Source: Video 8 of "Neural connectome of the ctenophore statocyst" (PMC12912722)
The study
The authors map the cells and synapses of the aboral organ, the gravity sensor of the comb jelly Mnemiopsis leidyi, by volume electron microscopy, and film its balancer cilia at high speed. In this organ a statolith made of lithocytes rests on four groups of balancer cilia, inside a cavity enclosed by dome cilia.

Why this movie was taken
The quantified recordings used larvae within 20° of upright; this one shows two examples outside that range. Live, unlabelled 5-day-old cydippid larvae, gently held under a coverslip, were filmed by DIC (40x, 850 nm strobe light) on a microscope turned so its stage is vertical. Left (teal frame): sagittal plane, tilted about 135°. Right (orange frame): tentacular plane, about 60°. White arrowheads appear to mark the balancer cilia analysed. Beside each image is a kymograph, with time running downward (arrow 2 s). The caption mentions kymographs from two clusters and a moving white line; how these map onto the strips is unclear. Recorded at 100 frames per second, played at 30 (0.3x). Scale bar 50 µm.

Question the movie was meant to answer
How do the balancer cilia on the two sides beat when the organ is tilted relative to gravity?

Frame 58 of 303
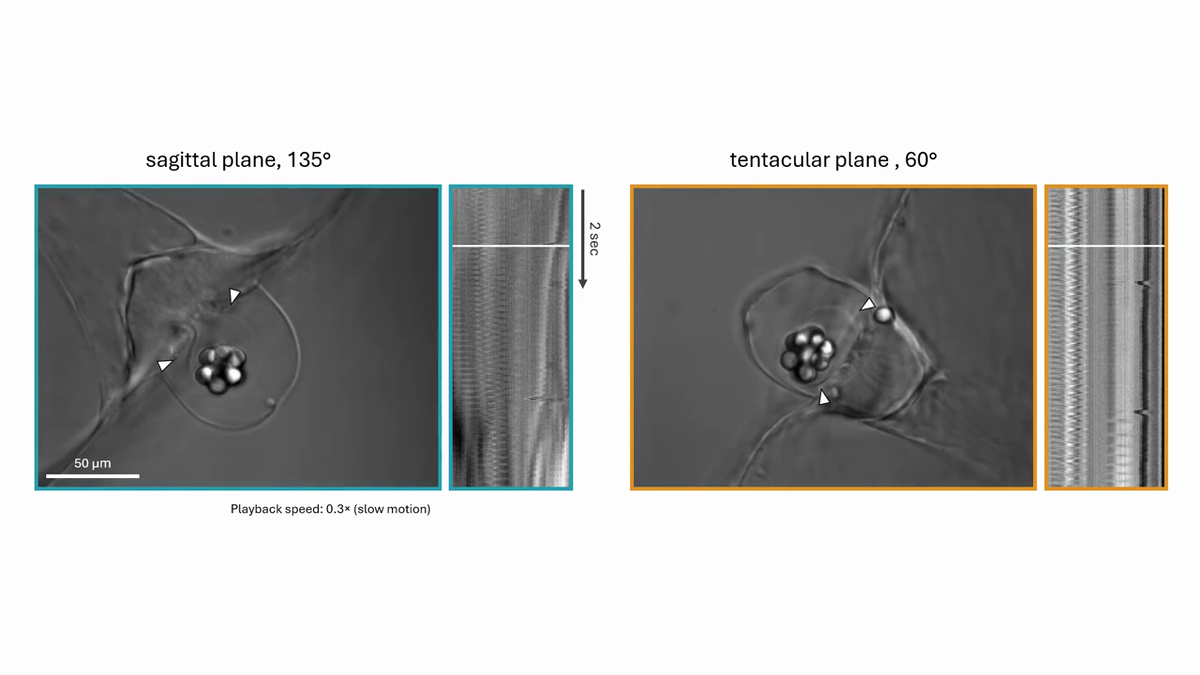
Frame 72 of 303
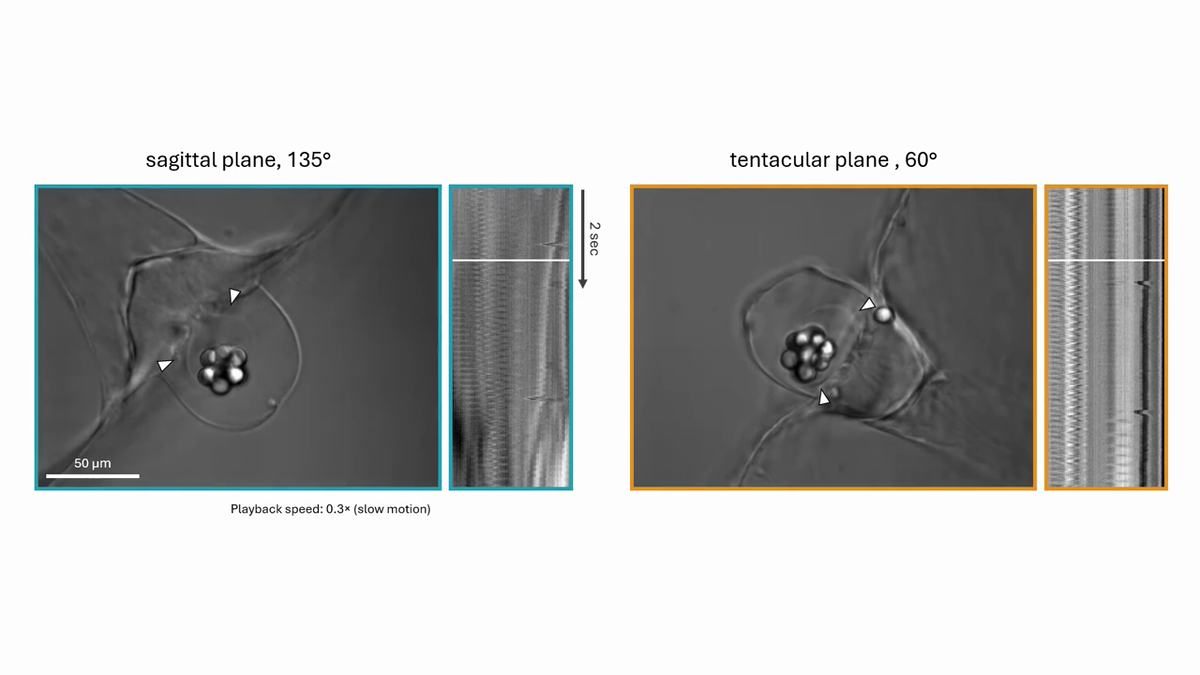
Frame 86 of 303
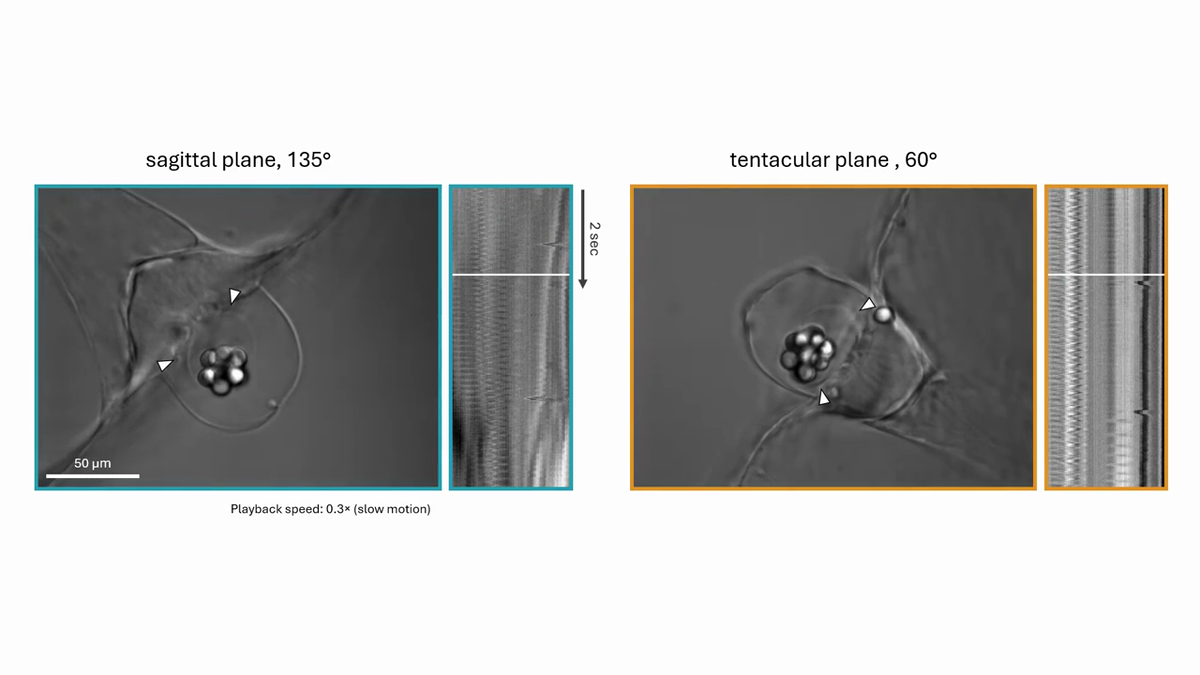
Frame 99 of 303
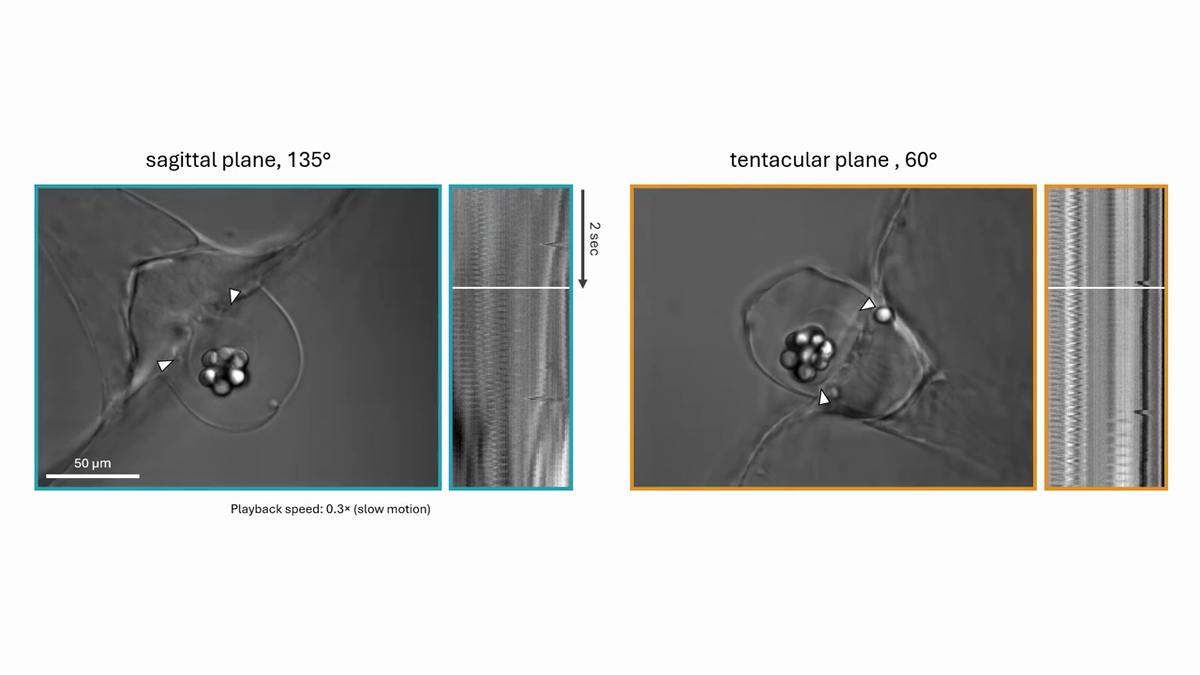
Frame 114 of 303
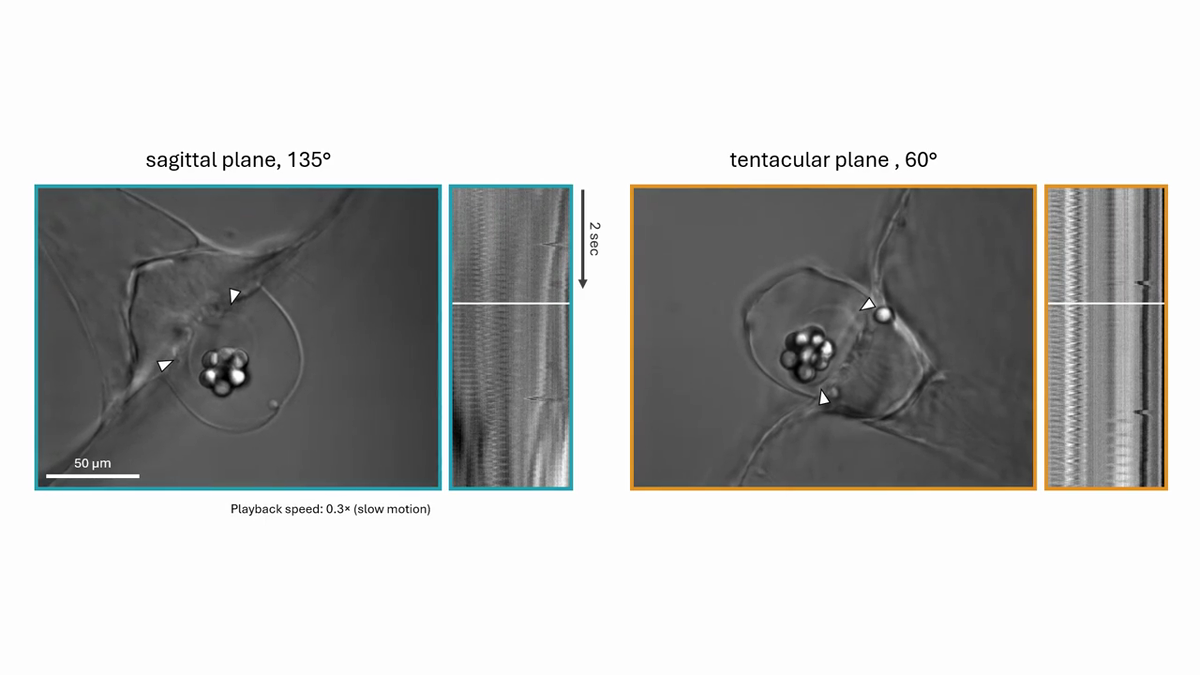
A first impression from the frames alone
The quiet lower group fires isolated full-speed single strokes instead of beating slowly. Seen: each lower group holds one curved pose for seconds, makes one stroke of about 0.1 s, returns to the same pose, and repeats this once (about 3.1 s later at 135°, about 2.6 s later at 60°). The stroke lasts about as long as one cycle of the upper group at 9 to 9.5 per second. Inference: the lower cilia are gated off and not slowed down, so when released they run one complete cycle at normal speed and stop. That resembles an all-or-none event from a subthreshold cell, and tilt would then control how often cycles are allowed more than how fast each runs. Established: ciliary cycles can be gated by membrane potential and calcium, and the aboral nerve net synapses on balancer cells. Two strokes per animal cannot separate a slow pacemaker from sporadic input.

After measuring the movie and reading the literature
Resting balancer cilia make lone, brief strokes
In both tilted comb-jelly larvae filmed (two strokes in each), the gravity-organ cilia on the quiet side stay still for more than 100 frames and then make a single brief stroke lasting about as long as one beat of the busy side; one upright larva shows a similar lengthening of rests before an arrest, so ordinary slow beating is the likeliest explanation.

In a tilted comb-jelly statocyst the upper balancer cilia beat continuously while the lower group is nearly still. The first reader saw the lower group make two isolated strokes in each larva. That holds in 2 of 2 larvae, 4 strokes in all. With the resting pose subtracted, the lower bundle at 135° is displaced only in frames 57-60 and 211-214, and at 60° in 94-98 and 224-227, apart from start-up motion that hides frames 1-16 at 135°. The two strokes of each animal look alike and do not coincide with duplicated frames, a body twitch or a particle.

What cannot be tested here comes first: whether tilt causes the quiet, whether a stroke is all-or-none, and whether nerves trigger it. There is one tilt per animal, one interval per animal, and no electrical or calcium record.

A stroke takes 4-5 frames; a cycle of the busy group takes 5.4 frames at 135° and 5-7 at 60°. So strokes are not slowed in proportion to their 130-154 frame spacing. A modest slowing remains possible: the busy group's active phase at 60° measured a median of 3 frames against 4 for the lower strokes. The reader's seconds are unsafe, because the '2 sec' arrow covers about 97-100 frames here and 59 in Videos 4-7. At the captioned 100 fps the intervals are about 1.5 and 1.3 s.

The gating interpretation is partly supported. In one clean upright trace (Video 6 left, 26 events) the interval stretches from about 10 to 24-30 frames before arrest while stroke width rises from about 4 to 5.5. Rest changes most, but the stroke lengthens too. Against a fixed stroke, width correlates positively with the next interval in 6 of 6 measured traces, 3 significantly, though five are noisy. The tilted lower group may be the far end of this continuum (inference across animals). A passive push is unlikely, but at 60° the statolith and cilia start within a frame of each other, so order is unresolved. Upright larvae also sit near arrest for many seconds.

The source paper partly contains the result: the strokes are visible in Video 8's kymographs, Fig. 4C shows spaced strokes in upright larvae, and the text reports only asymmetry and tilt-dependent frequency. Searches found no open paper on balancer stroke duration against interval; the Tamm and Lowe originals were not readable, so priority is not claimed.

Deciding test: in long recordings at several tilts, plot stroke duration and amplitude against preceding interval in the same group. Constant strokes over a tenfold interval range would support all-or-none release; graded strokes would refute it.

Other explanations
1. Distinct off-state with sporadic all-or-none release (the reader's view): similar pairs in 2 of 2 animals fit; the graded intervals of Video 6 make a separate off-state unnecessary, and the width-interval correlations speak against a strictly fixed event. About 15%.
2. Slow regular pacemaker in the quiet group: a sub-case of the best explanation. One interval per animal, so regularity is untestable.
3. Spontaneous near-arrest unrelated to tilt: upright larvae also spend many seconds at very low CBF (Fig. 4E, Fig. 4-S1 D-F). About 25% as the cause of the quiet; compatible with the stroke-level explanation.
4. Passive knock by statolith or debris: no particle seen, and statolith movements at 73 and 136 cause no bend. But in the 60° larva the statolith is already displaced in frame 94, when the lower cilia have only begun to move, and both move in 224, so order is unresolved there. About 7%.
5. Splice, duplicate-frame or drift artefact: excluded by frame checks. Under 2%.
6. Beat slowed uniformly in proportion to frequency: contradicted by 4-5 frame strokes at 130-154 frame intervals. Under 3%. A modest slowing (up to about 1.5-fold) is not excluded.

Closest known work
Nearest opened: PMC12912722 (the source paper). Same: tilt-dependent frequency, arrests and re-beats of the same cilia, and spaced strokes printed in Fig. 4C. Left as new: the measurement that the quiet-side strokes last about one busy-side cycle, and that rest lengthens far more than stroke.
It cites Tamm 1980, 1982 and Lowe 1997 for tilt-modulated frequency, pacemaking, and depolarisation/calcium activation; I could not read these, and they may already describe single strokes.
PMC10272528 (opened by keyword): comb cilia, one electrical signal per cilia strike; different cilia, frequency only; no passage on balancers.
PMC7017327 (review, opened by keyword): ciliary arrests with calcium rise and neural control of frequency across larvae; names balancers as pacemakers; no single-stroke analysis in the passages seen.
PMC5531833 (found in search, not opened): coordinated ciliary arrests in Platynereis.

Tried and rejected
Plain frame differences alone: confounded in the 135° larva by drift and start-up motion, so registered to tissue. Automated half-maximum width for the 135° strokes failed because the baseline drifted; duration there is read from difference images. Extra candidate events (60° larva at 73 and 136; both panels at 150) rejected as strokes. Automated stroke detection in Videos 4, 5 and 7 was noisy (drift, double peaks); its correlations are reported as contrary evidence but its widths are not relied on. Video 6 right was not measured for width. A slow statolith shift of about 3 px in the 60° larva after the second stroke occurs once and does not follow the first. Matching Fig. 4C to Video 6 to fix the frame rate was inconclusive. All 40 tool calls were used, so no further test could be run before resubmission.

